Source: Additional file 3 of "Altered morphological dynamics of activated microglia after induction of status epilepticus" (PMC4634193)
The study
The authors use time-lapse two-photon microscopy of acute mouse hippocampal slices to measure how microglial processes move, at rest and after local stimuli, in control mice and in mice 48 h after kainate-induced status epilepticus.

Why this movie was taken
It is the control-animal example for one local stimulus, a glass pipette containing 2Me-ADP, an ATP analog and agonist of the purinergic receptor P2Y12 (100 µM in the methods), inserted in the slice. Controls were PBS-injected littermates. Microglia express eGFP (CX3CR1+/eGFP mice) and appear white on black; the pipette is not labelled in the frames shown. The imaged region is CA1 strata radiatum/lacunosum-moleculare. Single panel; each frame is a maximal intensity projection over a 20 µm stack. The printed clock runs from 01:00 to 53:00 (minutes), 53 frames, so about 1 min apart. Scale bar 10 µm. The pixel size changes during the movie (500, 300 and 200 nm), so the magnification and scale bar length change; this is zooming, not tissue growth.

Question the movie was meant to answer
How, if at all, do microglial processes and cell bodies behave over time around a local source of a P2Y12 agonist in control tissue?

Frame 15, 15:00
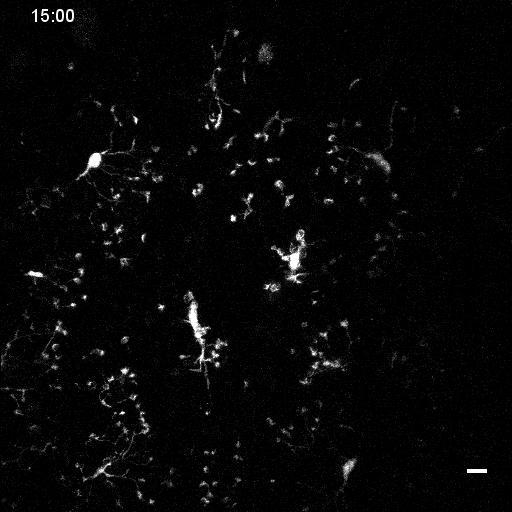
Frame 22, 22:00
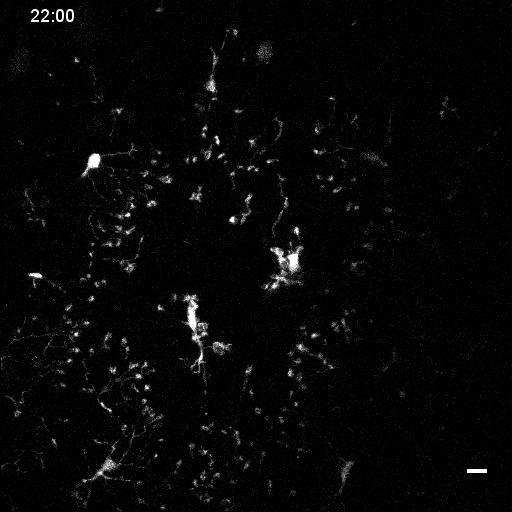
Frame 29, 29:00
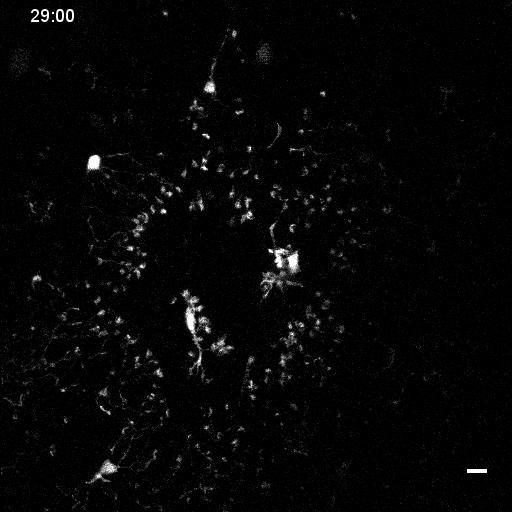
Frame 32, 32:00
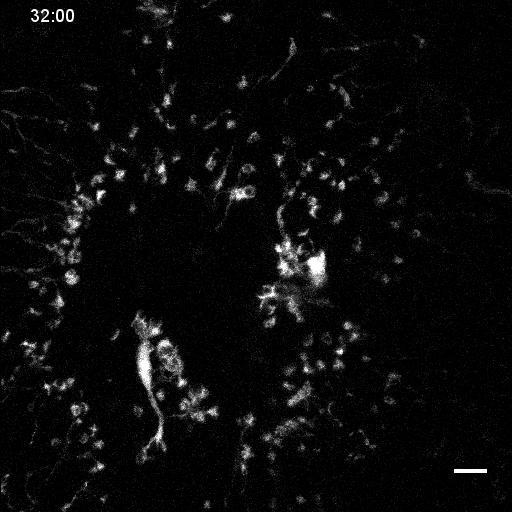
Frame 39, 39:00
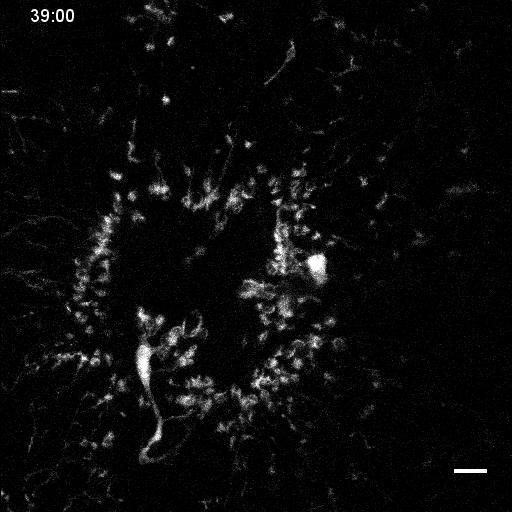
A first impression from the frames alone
Large hollow globes form on processes, persist for minutes, then give way to several small bulbs. Frames: besides the small bulbs, some endings become hollow, mesh-walled globes roughly 6-9 µm across. One stands on a thin stalk beside the elongated cell at about 18-23 min and is a cluster of bulbs by 24-27 min. A second, larger mesh cup (30-35 min) becomes a chain of bulbs ending in a big ring (36-38 min), and the ring opens and is replaced by lobes at 39-42 min. A similar globe sits on an upper-left process at about 15-22 min. Inference: these may be intermediates of tip splitting, where one ending spreads into a sheet, hollows and resolves into several tips, so that one branch supplies many endings to the front. Alternatives are cups wrapped around unlabelled objects (somata, vessels, debris) or large macropinosome-like structures. The earlier notes treated each as cup remodelling, not as a recurring globe-to-many-bulbs sequence.

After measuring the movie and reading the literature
Hollow globes on microglial tips during P2Y12 response
While brain immune cells reach toward a P2Y12 agonist, a few of their branch endings look like hollow balls or rings for several minutes, but in only one of four followed in this movie did the number of bulbs clearly rise afterwards.

Microglia around a P2Y12 agonist pipette send bulb-tipped processes inward. The first reader saw some endings become hollow globes and then several bulbs, and suggested tip splitting.

The decisive test, counting endings on each stalk in z-stacks, cannot be made on projections. The field-wide tests did not support a general phenomenon: ring-like patterns barely exceeded a bulb shuffle, and persistent ones did not exceed an overlaid, rotated copy. What remains is four structures followed individually.

All four look ring- or mesh-like. The clearest, at the left, enlarges in place from a small spot at 11-12 min to a full-circle rim twice as bright as its centre at 20-21 min; one minute later brightness sits on the source-facing edge, and bulbs follow. For most of its life it is only weakly hollow. A ring on a thin stalk is present at about 18-22 min, another lies against the elongated cell at 16-24 min, and a larger cup and open ring at 32-42 min.

More bulbs followed in one of four. At the left globe local maxima rise by about two, more than in 97% of comparable regions, though it was picked by eye and has close neighbours. The stalk ring assembled from bulbs already present on two side branches, left no more than before, and its site scored almost as ring-like before it formed. The other two show no rise.

Ring-like endings recur. The kainate 2Me-ADP movie has two: one outline gives way to lobes after four minutes, the other stays in place without becoming bulbs. The first is incomplete by the fit and its centre shifts slightly. A supplementary still of another control slice shows rings too. I saw none in two laser-lesion movies, but their thinner stacks and shorter duration make that weak.

I favour cups or shells that later open and remodel, with less than even odds. Contents, topology and cause are untested, and the stalk globe's lumen later fills, which argues against a solid object there. Overlap, swelling and splitting remain open.

Aborted cups at branch tips are known in zebrafish microglia. The source passages read do not describe these shapes, although Fig. S3A pictures them; several other supplements were not opened. What is left as new is one example of a globe followed by more bulbs.

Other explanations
1. Chance overlap or clustering of separate bulbs in a 20 µm projection: about 0.2 for the followed examples, likely for many detector hits. For: checks nulls; the stalk ring assembles from existing bulbs and its site scored ring-like before it did so. Against: the smooth, single left globe and the KA outlines.
2. Tip-splitting intermediate (the reader's inference): about 0.15. For: left globe, 1 of 4, beyond the 97th percentile of control regions. Against: no rise in 3 of 4; KA ring 2 did not resolve into bulbs.
3. Large macropinosome- or vacuole-like swelling: about 0.15. For: growth from a small spot and abrupt loss of the ring in one frame. Against: lobed mesh walls in several examples; no uptake evidence.
4. Focus, drift or display artefact: about 0.05. Neighbours stay sharp and saturation is low, but the sudden KA ring could be arrival from another depth.

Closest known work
Nearest opened: PMC9674339 (passages). Zebrafish microglia form phagocytic cups at branch tips; about 40% abort, cups lasting 1.5 min or longer being scored. Same: cup at a branch end that may be released. Differs: labelled apoptotic cargo, no P2Y12 source. Left as new: one instance of a globe followed by more bulbs during P2Y12-directed extension.
PMC12993954 (opened, passages): Arp2/3 inhibition gives blebbed tips (about 10% of control, 60% of treated microglia) while chemotaxis persists. Same: enlarged tips in slices. Differs: drug effect, no ring-to-bulb sequence.
PMC7798195 (opened, passages) and PMC5783715 (opened, keyword search): microglial directed motility; the searches returned no hollow endings.
PMC4596010, PMC7250868 (openings only): phagocytic cups on mammalian microglia. PMC7769883 (opening only): P2Y12-driven process motility.

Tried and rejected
- First ring detector gave no output; rerun faster.
- Whole-field ring detection did not convincingly exceed shuffle or overlay nulls.
- First ring score often locked onto gaps between bulbs and the cell body, so its radii are not used; its peak counts are. The whole-circle fit also jumped to a neighbouring body for the left globe at f22-23.
- General rise in bulb number as the explanation for the left globe: field count 243 at f10, 218 at f31, and control regions fell slightly.
- Automatic scale-bar measurement found nothing; stated pixel sizes were used.
- Ten literature searches gave no match for the sequence.

